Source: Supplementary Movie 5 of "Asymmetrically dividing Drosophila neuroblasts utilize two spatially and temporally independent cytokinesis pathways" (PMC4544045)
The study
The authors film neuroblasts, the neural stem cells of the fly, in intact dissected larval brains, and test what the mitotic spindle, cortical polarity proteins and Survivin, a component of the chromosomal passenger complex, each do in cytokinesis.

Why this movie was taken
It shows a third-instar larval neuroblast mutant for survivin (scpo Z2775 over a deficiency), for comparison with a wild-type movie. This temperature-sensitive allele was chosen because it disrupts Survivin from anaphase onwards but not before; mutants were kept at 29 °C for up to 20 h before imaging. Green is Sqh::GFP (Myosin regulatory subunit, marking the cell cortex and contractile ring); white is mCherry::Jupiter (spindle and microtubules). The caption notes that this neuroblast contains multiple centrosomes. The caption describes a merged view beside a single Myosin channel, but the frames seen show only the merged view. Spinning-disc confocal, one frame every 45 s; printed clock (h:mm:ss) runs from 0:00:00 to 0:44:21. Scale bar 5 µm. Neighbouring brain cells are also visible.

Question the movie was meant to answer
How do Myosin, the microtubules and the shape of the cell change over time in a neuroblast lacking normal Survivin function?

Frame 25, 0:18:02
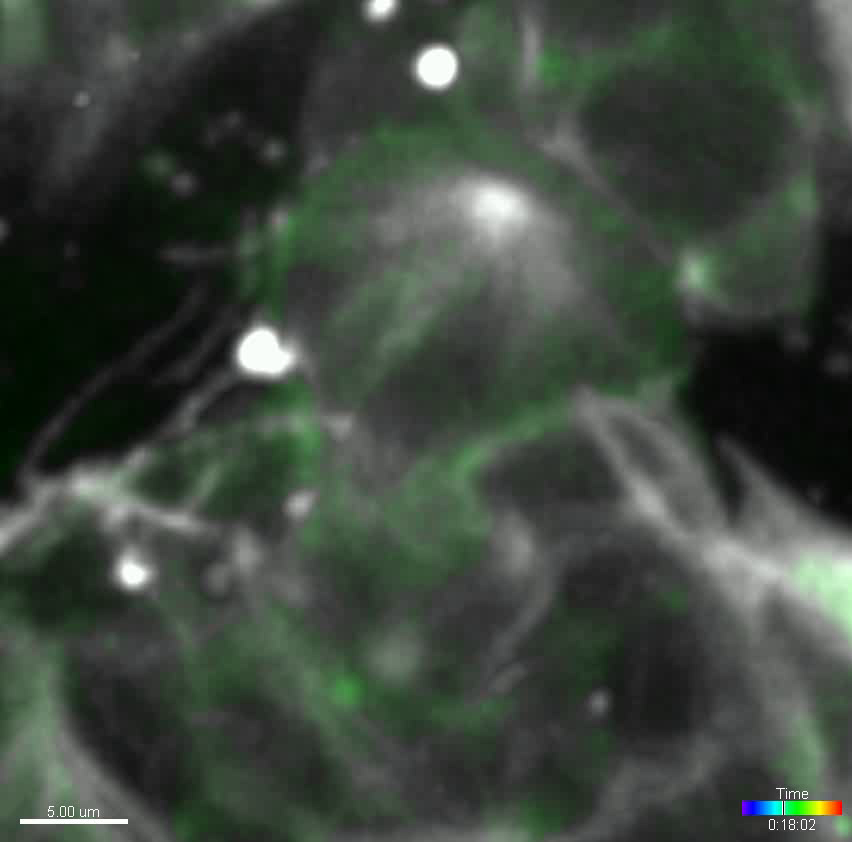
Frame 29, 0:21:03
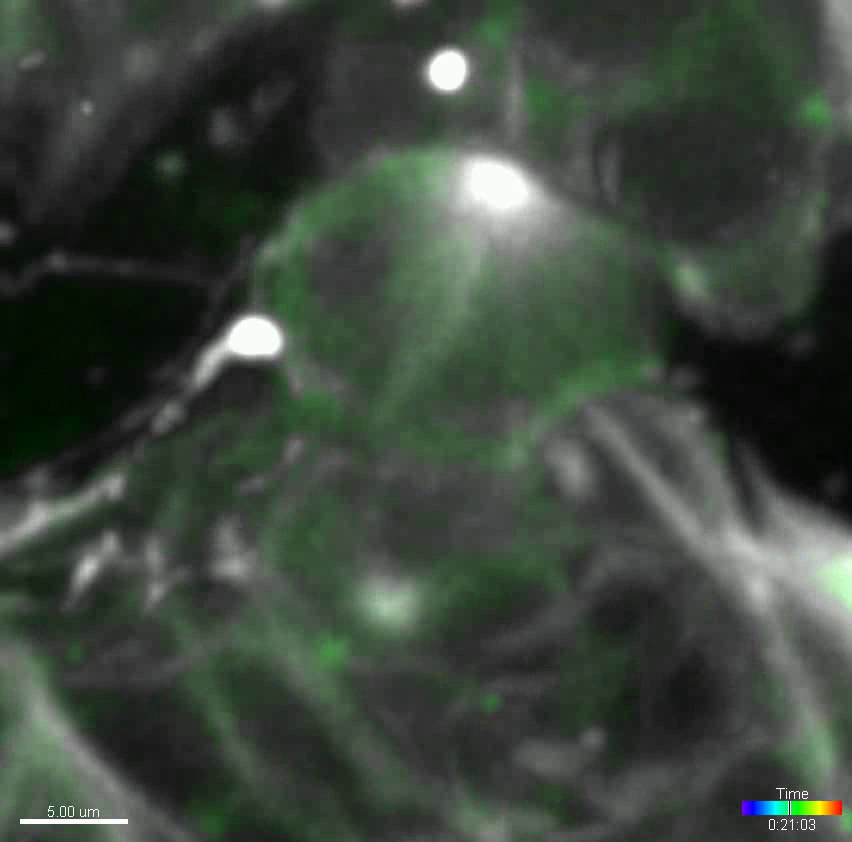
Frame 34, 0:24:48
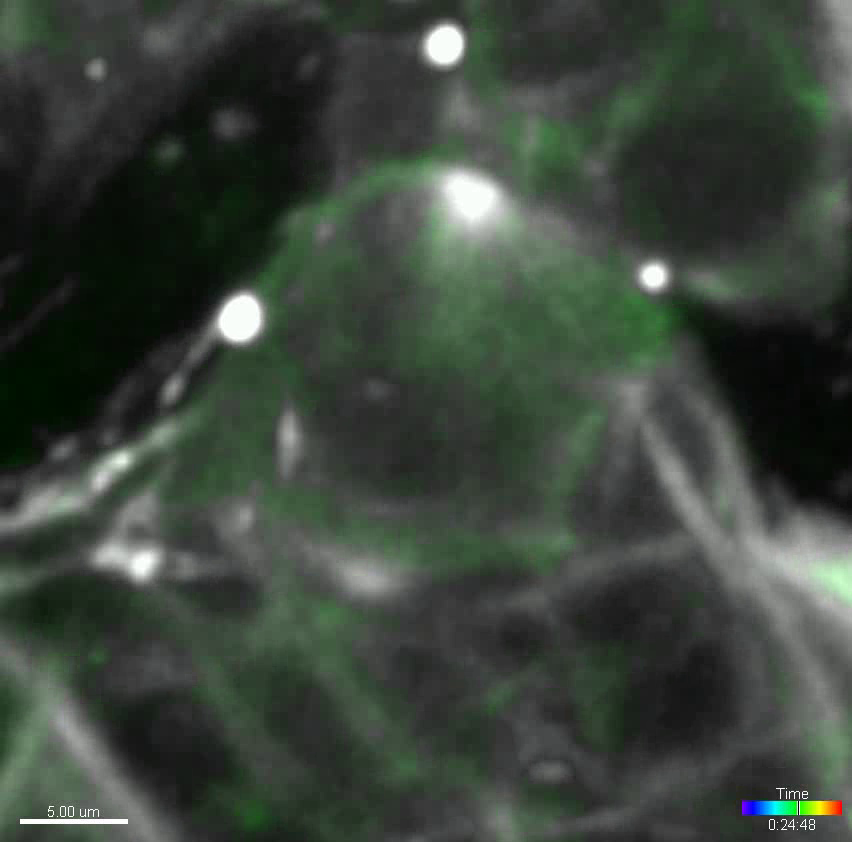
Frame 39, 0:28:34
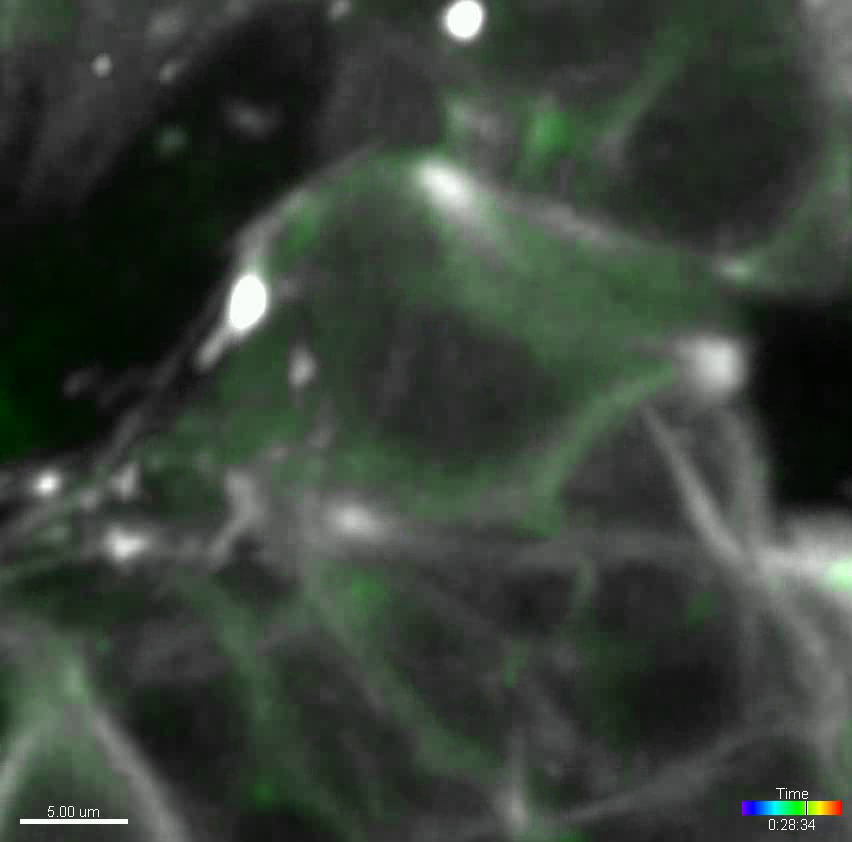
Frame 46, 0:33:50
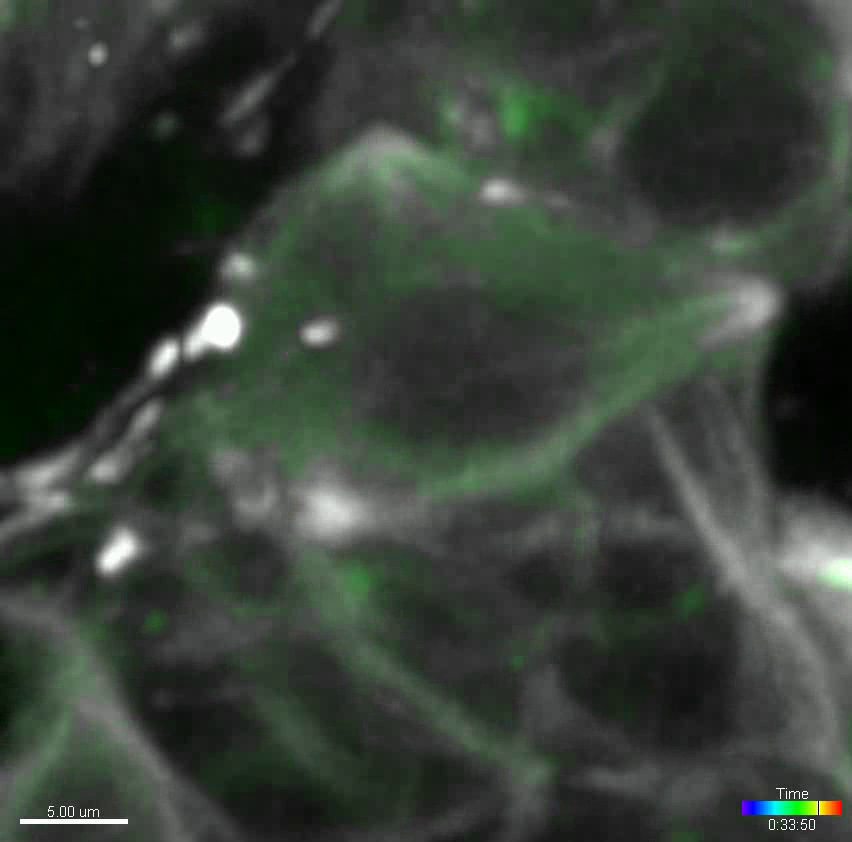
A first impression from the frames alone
Two asters joined by a microtubule band may mark a thin, separated anucleate piece of the cell rather than an unrelated neighbour. A faint Jupiter patch lies just outside the folded flank from about 0:17:17, near the place where one flanking aster had faded. The notes follow a lateral focus there from 0:19:30, and it brightens at the lateral tip by 0:26:19. It later shares a band along the outside of the Myosin-lined margin with the inner aster, which came from this cell's spindle. An unproposed reading is that the Myosin-lined flank partly cut off a thin lobe holding two original poles, while both nuclei stayed in the large part. Cytokinesis would then be misplaced rather than simply failed. Continuity between the lost flanking aster and the lateral focus is not seen, and a neighbour's fibre bundles end at the same place.

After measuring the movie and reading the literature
Extra microtubule aster at a reopened cell's corner
In one filmed fly neural stem cell that failed to divide, a microtubule focus moved to the corner of the re-merged cell; it may be one of the cell's own extra poles, and no cut-off nucleus-free piece was shown.

What could not be tested comes first. Whether the focus and the main cell share a membrane needs depth or a membrane marker, and this movie gives neither. The counts below come from one cell.

The focus is real. It was measured in 26 of 26 sampled frames from frame 22 to 60, with consecutive steps up to 2.5 um, and a second tracker agrees over frames 24-37. The inner aster is the basal pole of this cell.

The separate-lobe reading is not supported. Of 33 profiles across the band, 25 place the microtubule peak inside the Myosin edge and 8 outside; 30 show no second outer Myosin bump and 3 do, all next to the inner aster in frames 54-60. The space beyond the flank belongs to a neighbour present before furrowing. The inner aster was as Myosin-positive as cytoplasm in frames 26-31. Darkness in green at a bright aster proves little, since the apical aster reads the same. Fig. 5d, apparently this cell, shows one re-merged body with two nuclei.

Whose focus it is remains open. I favour this cell's right flanking aster, at about one in two. It is inside the ring at frame 20, weak at frame 21, and the focus appears at the bulb in frame 22. Fig. 5d shows a streak inside the bulb wall near the matching place, aligned by eye, and a later corner focus with arms toward the cell. Against this, a Myosin peak separates focus and cytoplasm at frames 32-33, and at frame 60 the tip is again low in Myosin. A neighbour's centrosome is the main rival, at about one in three. Fibre ends are less likely: the bundle moves 4-6 um, the focus 22 um. That replaces my earlier drift check, which had no control.

Of four other movies, none shows a lobe. One, aurB RNAi, shows an extra aster resting at the corner beside a neighbour, though it never entered the bulb.

The paper reports furrow reopening and multiple centrosomes, plots scpo furrow position and aurB reopening. The passages read do not follow extra asters. What remains is a small detail of failed cytokinesis; the cause of the movement is untested.

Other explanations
(a) Centrosome of a pre-existing neighbour, about 35%. For: a low-Sqh, Jupiter-rimmed cell is right of the ring before furrowing and fills the indentation (dark wedge in movie); the focus lies in that wedge in f27-32 in this view with a Myosin wall on its inner side at f32-33. Against: streak inside the bulb wall and arms into the main cell in Fig. 5d, Myosin at the tip f51-57. A faint patch beneath the ring at f13-21 is disfavoured as its precursor because the rim strand at f22 (473,668) continues it while the focus is also present; not excluded. (b) Thin separated anucleate lobe, about 5%. For: 8 of 33 profiles with J outside the Myosin edge, 3 of 33 with a second outer bump beside the inner aster at f54-60, the f32-33 wall. Against: space beyond the flank is an existing cell; inner aster is in Myosin-positive cytoplasm at f26-31; the bulb that received the inner aster re-merged (Fig. 5d). (c) End of neighbour or glial fibres, about 10%. For: fibres end near it and themselves move 4-6 um. Against: the focus moves 22 um, and is already present about 245 px (11 um) from the fibre top at f22-24.

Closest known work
Nearest opened: PMC4544045 (the source; passages and Figs 5-7): same cell, furrow reopening, multiple centrosomes. Left over: the track of one lateral focus to the corner, identity uncertain. PMC4006750 (opened in passages): GOLPH3 knockdown neuroblasts, 30% of mid-telophases lack a fully constricted ring and 6% of metaphases are tetraploid; fixed cells, no aster tracking in the passages read. PMC6138640 (not opened, search result only): last-born daughter and division orientation. Searches in checks gave no closer match; they cover titles and abstracts only.

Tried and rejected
Backward auto-tracking from f24 jumped to the central pole: discarded. Low Myosin at asters as a membership test: fails on the apical aster. A check phase-correlation zeros: discarded, no control, and contradicted by template tracking. My earlier by-eye statement that 8 of 10 times lacked a second Myosin line is replaced by the count of 33 profiles, 30 without and 3 with. Pre-anaphase patch as precursor: disfavoured, not excluded.

